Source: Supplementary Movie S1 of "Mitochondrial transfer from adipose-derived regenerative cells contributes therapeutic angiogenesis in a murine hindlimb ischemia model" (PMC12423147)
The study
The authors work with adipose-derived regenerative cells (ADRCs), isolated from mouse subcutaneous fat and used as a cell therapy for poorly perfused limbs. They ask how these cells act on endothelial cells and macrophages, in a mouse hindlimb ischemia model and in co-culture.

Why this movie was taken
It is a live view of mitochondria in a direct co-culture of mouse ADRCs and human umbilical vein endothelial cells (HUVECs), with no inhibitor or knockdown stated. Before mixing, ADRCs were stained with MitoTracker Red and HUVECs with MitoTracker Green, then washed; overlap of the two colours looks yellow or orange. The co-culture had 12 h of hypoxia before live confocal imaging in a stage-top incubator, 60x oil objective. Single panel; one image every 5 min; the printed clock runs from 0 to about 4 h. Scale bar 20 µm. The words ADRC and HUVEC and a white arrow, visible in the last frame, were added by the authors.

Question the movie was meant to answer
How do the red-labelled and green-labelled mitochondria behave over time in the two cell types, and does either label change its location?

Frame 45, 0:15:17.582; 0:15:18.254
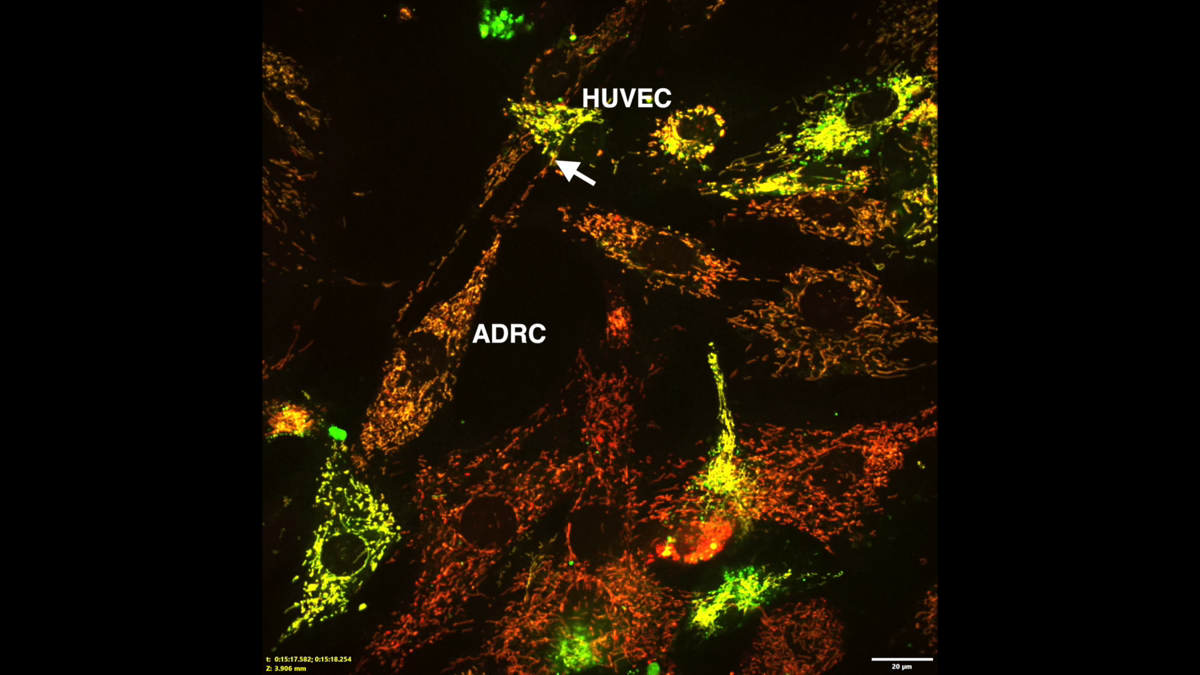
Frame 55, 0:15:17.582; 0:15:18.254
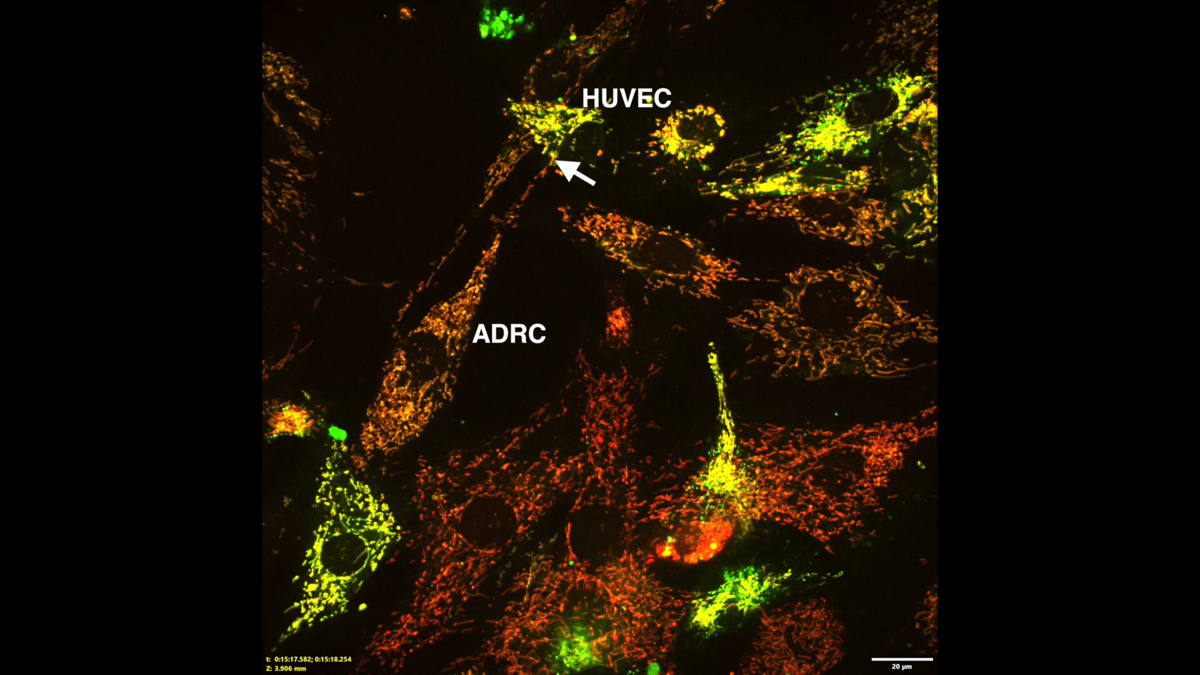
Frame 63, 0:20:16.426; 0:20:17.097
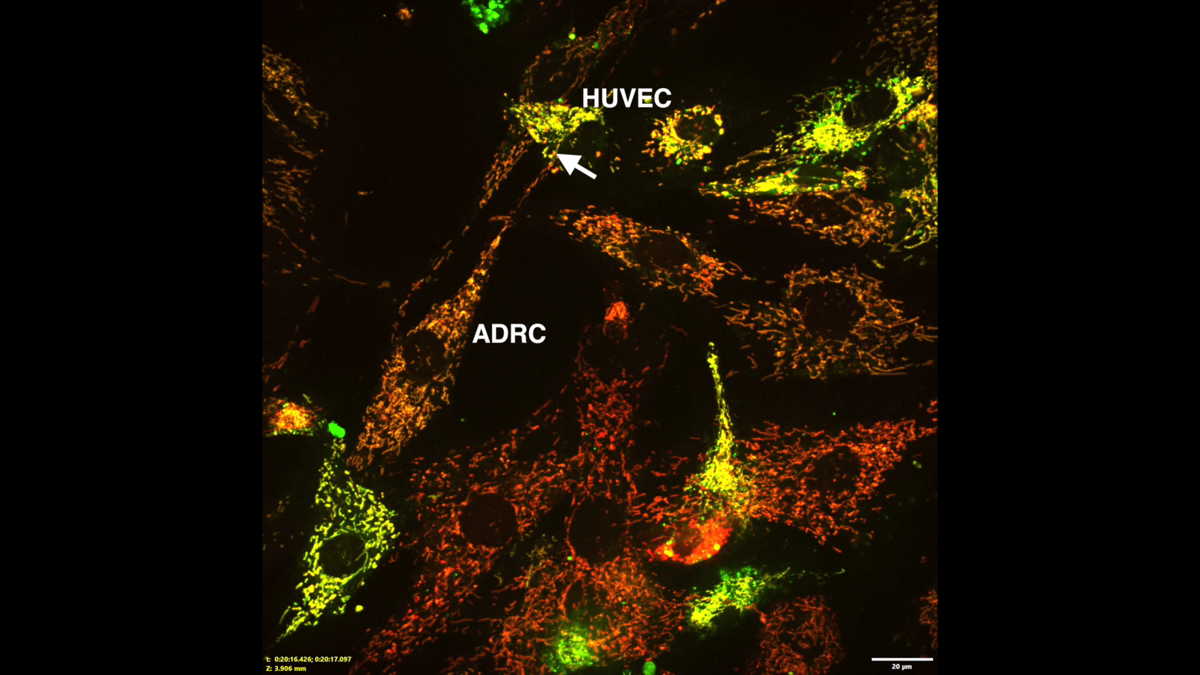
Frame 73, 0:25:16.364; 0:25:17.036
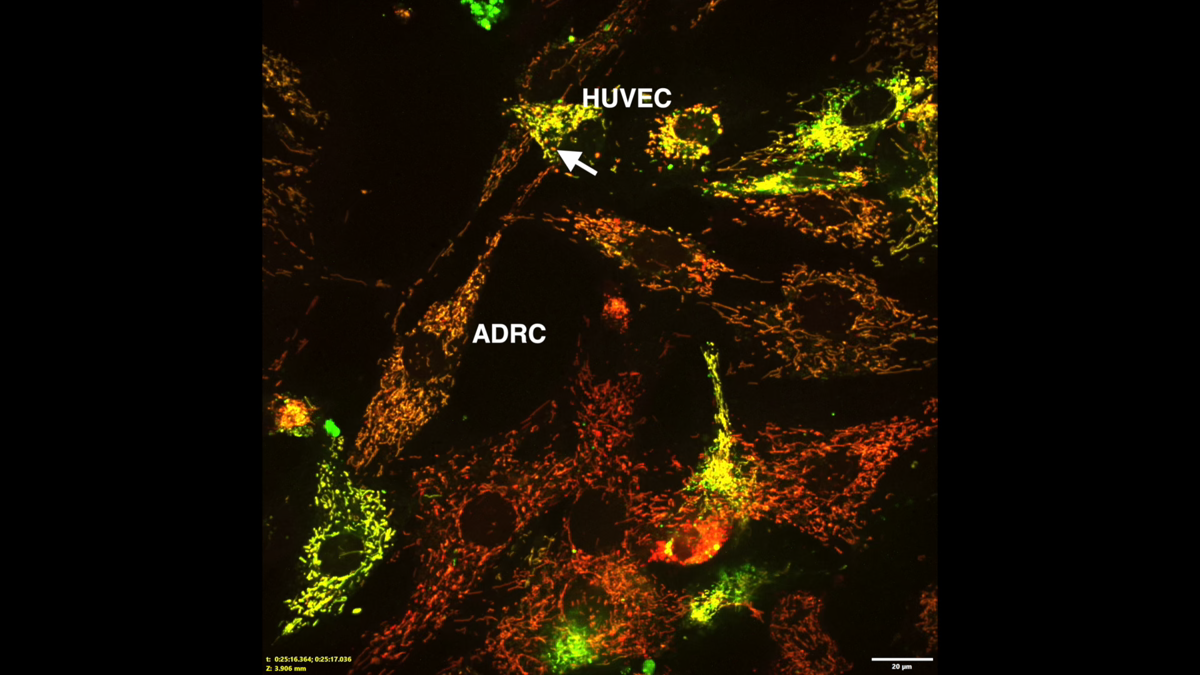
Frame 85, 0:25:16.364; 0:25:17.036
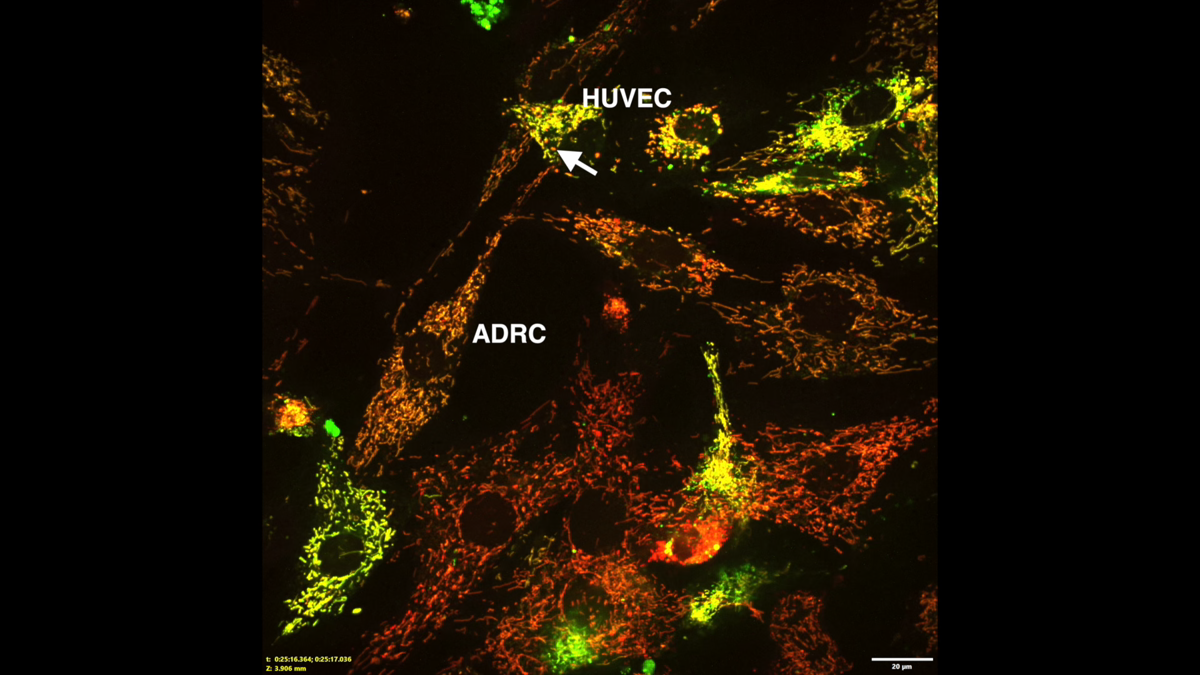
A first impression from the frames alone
A Red-rich spot stays in the HUVEC's tip after the ADRC's mitochondrial row moves aside. Frames: the ADRC's row meets the HUVEC's edge at about 0:15. A compact Red-rich spot stands out there by 0:20 and stays in the tip until about 1:05, although the row breaks up, swings aside and later disappears. Simple overlap with the process should have moved with the process. Inference: an organelle may have been left in or on the HUVEC. The crossing falls between five-minute samples, and this HUVEC already held similar Red-rich bodies at 0:00, so transfer is not shown.

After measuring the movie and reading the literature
A red spot stays behind in an endothelial cell
In one filmed encounter, a small red-dyed spot stays at the edge of a blood-vessel lining cell after the fat-derived cell's row of red mitochondria moves away, but a second lining cell with no visible fat-cell strand near it forms similar spots, so the film cannot say whether this one was handed over.

What cannot be tested comes first: the file has no donor-specific mark, no membrane label, no depth, no images between five-minute points and no ADRC-free control. Whether a mitochondrion changed cells is therefore undecided.

What is seen concerns one spot in one HUVEC. A fat-derived cell's thin process carries a row of red mitochondria to the HUVEC's edge. A Red-rich spot stands in the tip from 0:20 and can be linked to 1:30, with contrast 0.23-0.41 against about zero for the HUVEC as a whole. The link needs a 7-pixel step; with 5 pixels it breaks at 0:40. The row's nearest clearly red piece is 10 pixels away at 0:20, 17 at 0:25 and 14-36 later. So the spot does stay when the row moves aside. But the row already overlies the tip by 0:05, a faint thread remains until about 0:45, and the spot outlasts 1:05.

I favour, at about 55%, a resident body of the HUVEC. Its mitochondria are yellow from the start, so red does not identify the donor. Both other bodies followed in this cell's area, two of two, become redder up to 1:30, as the arrowed spot does up to 1:00. A neighbouring ring-shaped HUVEC is the most useful comparison: 10-12 µm from any sizeable Red-rich structure, it rises from 4 Red-rich peaks to 26 within 20 minutes, and two or three distinct bodies last to 1:00. Against this, two of four HUVECs counted show few such peaks, only three of nine peaks in the arrowed HUVEC persist, and body A started next to the process. Why bodies redden is untested.

A left-behind ADRC mitochondrion stands at about 30%. Position, timing and colour fit it, and the paper's sorted HUVECs carry mouse mtDNA and rodent COX IV, but that does not identify this spot. Dye passage (10%) and overlap (5%) remain.

The event is in the paper: Fig. 2B Set 1 arrows this spot at 0:10-0:40 as transfer. I also viewed Figs. S2 and S3 and opened Videos S2-S5; none shows a matching case, though S2 and S3 were not tracked. Published work I opened shows MitoTracker dyes can pass between cells without mitochondria. What remains is a modest caution about one panel: its arrowed spot cannot be told apart from bodies that form without a visible ADRC process.

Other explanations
(1) ADRC mitochondrion or process tip left in or on the HUVEC, about 30%. FOR, seen: it lies on the row's line at 0:20; the row's end is then about 6 µm away and the spot stays; q 0.39-0.41 at 0:50-1:00 is like the row's (0.36-0.41 at 0:05-0:25). Sorted HUVECs contain mouse mtDNA and rodent COX IV (Fig. 2D,E), a population result. AGAINST: colour does not separate it from A, B or ring-cell bodies; the step falls between images; inside versus outside the HUVEC untested.
(2) Local dye passage at contact, about 10%. FOR: contact-dependent MitoTracker Red transfer without mitochondria (PMC10917768). AGAINST: no obvious reason for one 1-2 µm body. Untested here.
(3) Overlap with an ADRC process above or below, about 5% after 0:50. FOR: overlap at 0:05-0:20, faint thread to 0:45. AGAINST: visible pieces 14-22 px away later. An unlabelled process would be invisible.

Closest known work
Nearest, opened: PMC12423147 (source) claims this same spot as transfer. Left as new: the spot outlasts the row's departure by about an hour in 1 of 1 case, and similar spots form in a HUVEC with no visible process near it; this is a caution, not a new phenomenon.
PMC10917768 (opened): MitoTracker Red passes between touching cells without mitochondria, even from red blood cells; different cells, no left-behind spot.
PMC13030966 (opened): CMXRos and MitoTracker Green pass from astrocytes to neurons without GFP-tagged mitochondria; different cells.
PMC7330858, PMC5778754, PMC4982045 (not opened): mesenchymal stem cells giving mitochondria to other cells. PMC12226421 (not opened): HUVECs shed mitochondria in migrasomes that other cells take up; opposite donor.

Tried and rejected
Held frames counted as time points: avoided. Drift as cause: too small. Whole-cell red shift by bleaching: HUVEC mean stays near 0. Noise linking: random mitochondrial pixels in a check reached 1:00 in 0-5%, but those boxes were loosely placed: the 'ring' box missed half the ring cell and the lower-left box included ADRC; the unmasked boxes of a check also take in ADRC. I therefore do not use their per-cell counts, and withdraw the earlier '3 of 17' figure; a check replaces them with hand-checked boxes. Uniqueness of the spot: rejected. Later tracking of the second spot jumped to the ADRC process and was not used. S2: no comparable spot could be picked out around its arrow.

